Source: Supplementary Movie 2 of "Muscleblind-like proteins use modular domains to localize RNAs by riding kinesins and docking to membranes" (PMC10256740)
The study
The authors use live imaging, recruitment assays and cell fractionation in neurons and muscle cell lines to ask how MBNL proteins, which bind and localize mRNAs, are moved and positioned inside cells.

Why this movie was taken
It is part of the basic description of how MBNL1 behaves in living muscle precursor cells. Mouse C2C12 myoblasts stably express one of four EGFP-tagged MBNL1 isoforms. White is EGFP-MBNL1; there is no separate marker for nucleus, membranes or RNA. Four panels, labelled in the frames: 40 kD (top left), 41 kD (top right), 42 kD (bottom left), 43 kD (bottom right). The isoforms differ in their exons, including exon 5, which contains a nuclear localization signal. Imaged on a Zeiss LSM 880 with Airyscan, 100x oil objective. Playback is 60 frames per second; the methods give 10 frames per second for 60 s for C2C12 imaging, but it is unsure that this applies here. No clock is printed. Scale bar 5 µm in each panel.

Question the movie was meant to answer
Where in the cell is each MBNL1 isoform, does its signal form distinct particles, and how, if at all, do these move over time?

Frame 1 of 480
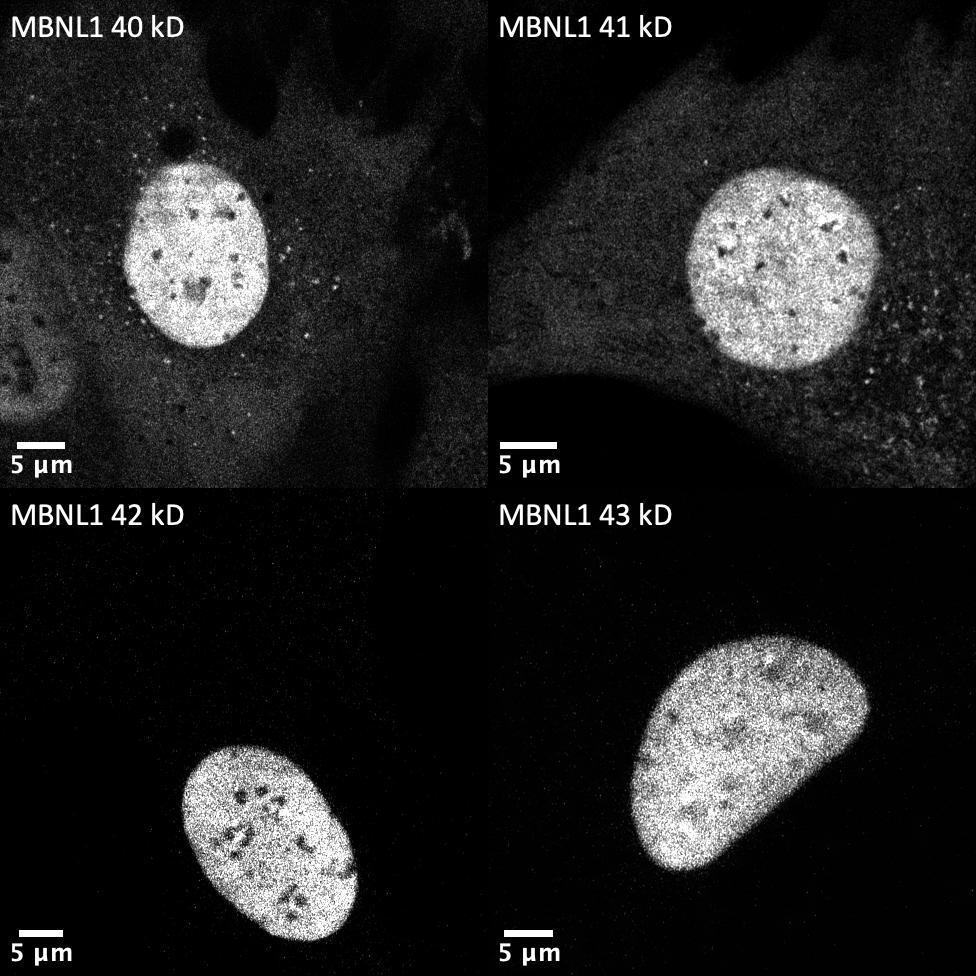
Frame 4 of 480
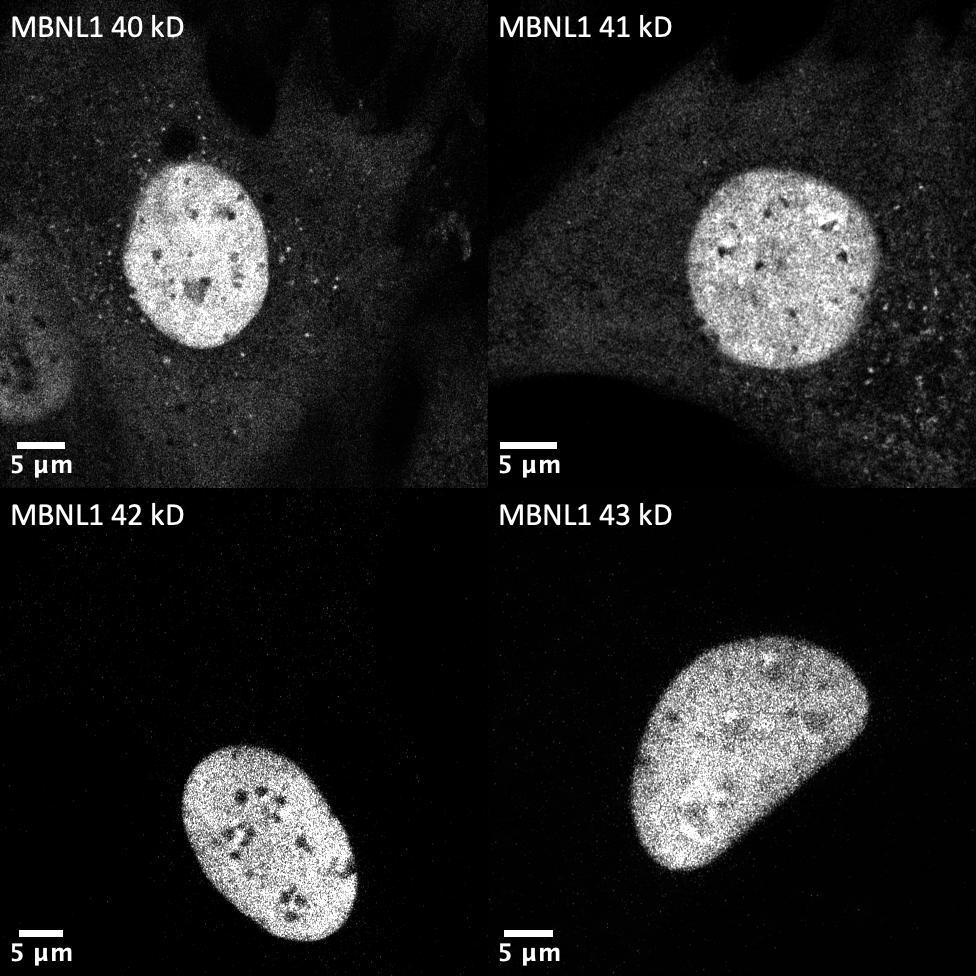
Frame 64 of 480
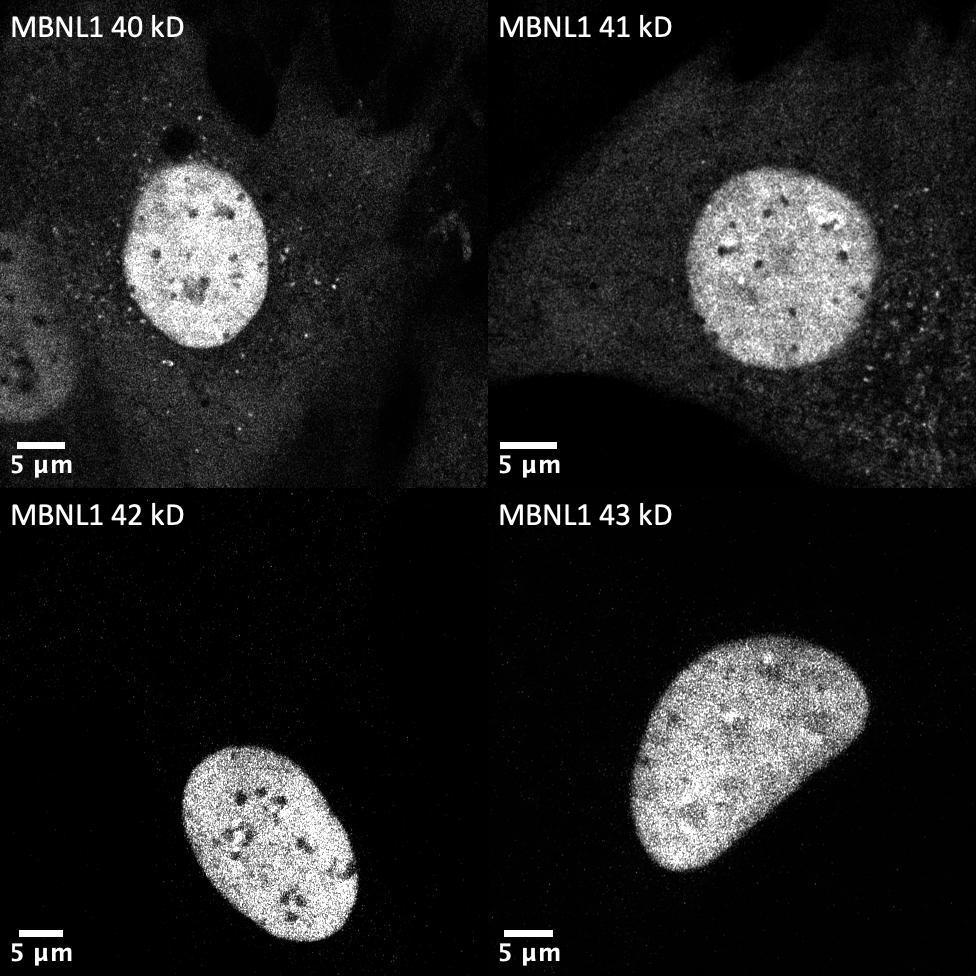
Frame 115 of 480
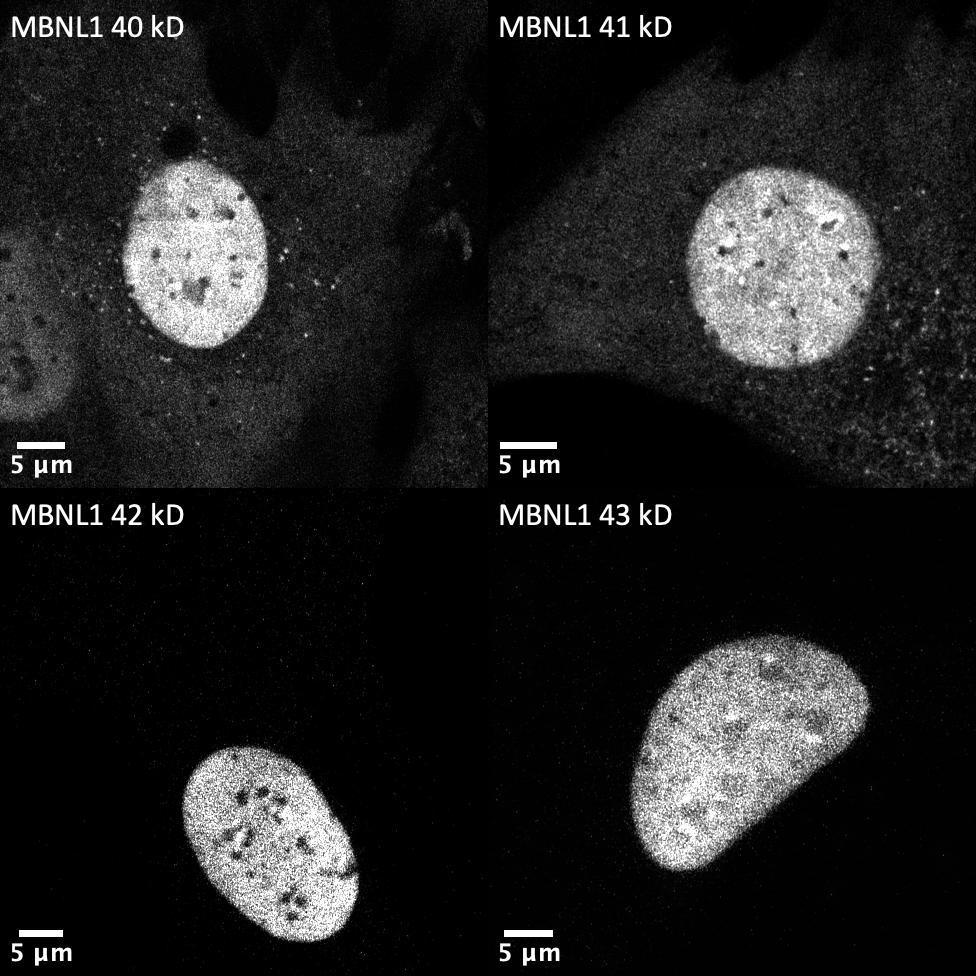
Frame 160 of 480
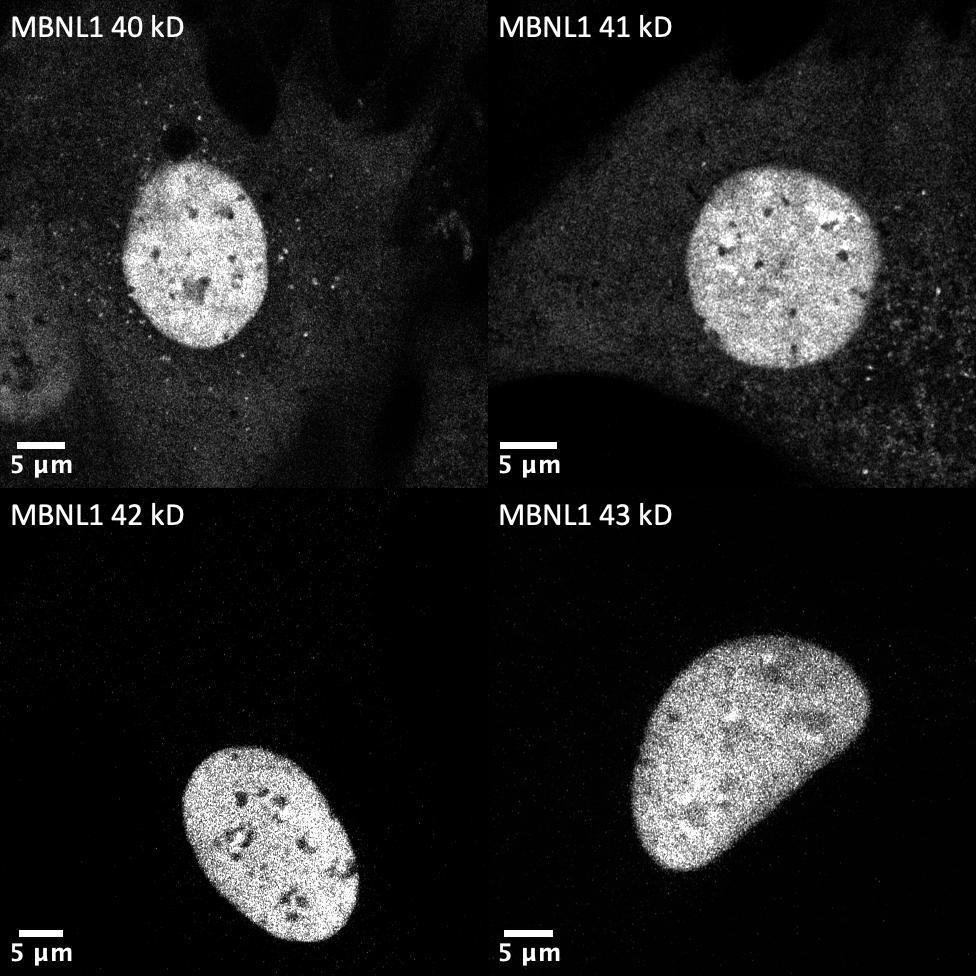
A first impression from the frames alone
One cytoplasm holds MBNL1 particles in one region and lets them wander in another. Seen: 40 kD puncta beside and above the nucleus keep their places through the movie. Those in the lobe below wander by 1 to 2 µm, with displacement growing roughly as diffusion would (from the earlier tracking notes). The split follows location within one cell, so isoform or expression level cannot cause it. Inference: particles near the nucleus may be anchored to ER, Golgi or microtubules, or caged by packed organelles, while the lobe has a looser mesh. Particle size could also differ between the regions. Regional anchoring would be one way for a cell to position MBNL1 and any bound RNA without long transport runs.

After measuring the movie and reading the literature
MBNL1 granules wander in an organelle-poor lobe
In one living muscle precursor cell, six MBNL1 granules in a lobe with few visible organelles wandered by about 2 µm, while most granules in the organelle-packed cytoplasm above and to the right of the nucleus moved far less; the cause is untested.

This finding rests on one cell. No organelle marker, inert granule-sized tracer, drug or tail mutant was imaged with it, so why the granules differ cannot be settled here.

What is seen is clear. In the 40 kD myoblast, all six tracked granules in the lobe below the nucleus roamed 1.5 to 2.6 µm, and their mean squared displacement grew almost linearly with time. The 51 granules above and to the right of the nucleus moved far less, 11-fold lower in squared displacement at the longest lag. The contrast survives matching for brightness and for distance from the nucleus, twelve tracker settings and counting 5 µm tiles instead of granules. Artificial static spots stay static in the lobe, and the granules do not drift together. The split is not clean: granules left of the nucleus are intermediate, and 14 of 83 granules outside the lobe move as much as the slowest lobe granule.

Averaging the movie shows dark rods and dots, probably organelles, filling the cytoplasm round the nucleus and ending abruptly at the smooth lobe. Organelle packing is thus a natural candidate. My first support for it was partly circular, because motion blurs texture in a long average. Measured over short blocks, the lobe is still smoother, but texture only weakly predicts mobility elsewhere, and the left side has as much texture with more motion. Packing may explain the lobe; it does not explain the whole cell.

Would any particle behave this way, or only MBNL1? One large body that excludes MBNL1 wandered up to 6.9 µm in the lobe while another beside the nucleus stayed. That hints at a general effect, but it is one body against one, and the mover may be motor-driven. My attempt to count more such bodies failed its control. The paper's evidence that the MBNL1 tail favours membranes keeps specific docking alive.

The other panels and movies do not decide. In the 41 kD cell one granule on the smooth side wanders and two slower ones do not. Movies 3, 4 and 5 show no organelles, and mobility there has no consistent link to distance.

The paper reports mostly anchored and occasionally diffusive granules but, in what I could read and see, never maps them. The nearest opened work, on DCP1A condensates, ties immobility to ER attachment. What remains new is a sharp regional contrast for MBNL1 granules in one unstressed cell. The decisive test is inert tracers of granule size beside full-length and tail-deleted MBNL1, with ER and mitochondria labelled.

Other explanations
1) MBNL1-specific membrane docking, weaker where membranes are few (25%). For: source Fig. 5d and Fig. 6 show the C-terminal tail raises membrane fraction and lowers mobility; DCP1A condensates are ER-bound while inert tracers run free. Against: 1 MBNL1-free body is also mobile in the lobe. Untested here.
2) Generic caging or active stirring (45%). For: the same body; exponent near 1 also fits active diffusion. Against: the left side is equally textured but more mobile; in the DCP1A study inert 40 nm tracers were not corralled, though they are smaller.
3) Lobe is a different optical height or an overlapping cell (10%). For: V-shaped edges, brighter. Against: the visible outline in Fig. 1f includes the lower part in the same cell; no membrane gap. No z-data.
4) Granule size or kind differs (10%). Brightness matching keeps the effect, but true size is unresolved.
5) Noise, drift, flow (<3%): checks.
Remaining 7%: other.

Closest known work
Nearest opened: PMC12262303 - DCP1A condensates under hyperosmotic stress are held by ER attachment, almost none in membrane-poor regions, inert GEMs free. New here: in 1 unstressed cell, MBNL1 granules do occur in an organelle-poor lobe and are mobile there; no mechanism is shown.
PMC10256740 (source, opened): anchored and diffusive MBNL1 granules in this movie; no regional analysis found.
PMC10088059 (opened): some P-bodies tethered to ER; no mobility map in passages read.
PMC10027447 (opened): GEM diffusion is heterogeneous in fission yeast without clear regional difference; cites slower perinuclear GEMs in Ashbya (that paper not opened).
PMC10939199 (opened) and PMC7326962 (abstract only): trapped and active random motion of viral RNP bodies and endosomes; no regional split in passages read.

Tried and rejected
Whole-movie texture correlation as evidence: circular, replaced; the link outside the lobe halved. More dark bodies as tracers: 7 lobe candidates gave median MSD 0.61 vs 0.044 above/right, but starts at random empty points in the lobe gave 0.36, and faint injected static ones (amplitude 10) 0.11-0.53, so faint lobe bodies are unreliable; the second strong candidate (409,229) lies on the path of the large void and is probably the same body. Tracer count stays at 1.
'Near versus far from nucleus': distance does not predict mobility outside the lobe (rho 0.12, p=0.27).
Movies 4/5, mobility vs distance: MCP+MS2 without MBNL1 rho 0.30 (p=0.01); RIM -0.07, ΔC 0.12, C-term 0.08 (n.s.). Neighbour similarity: RIM 0.05, MCP 0.04, C-term 0.04 (n.s.), ΔC 0.17 (p=0.002). Δ3ΔC discarded, nuclear spots were tracked. No consistent regional pattern.
41 kD: Rg vs whole-movie texture rho -0.33, same circularity, and tracks prone to identity swaps. Movie 3 is a single-track crop. One injected spot (240,320) was not recovered. In the mesh, some mobile granules could be lost or swapped by the tracker.

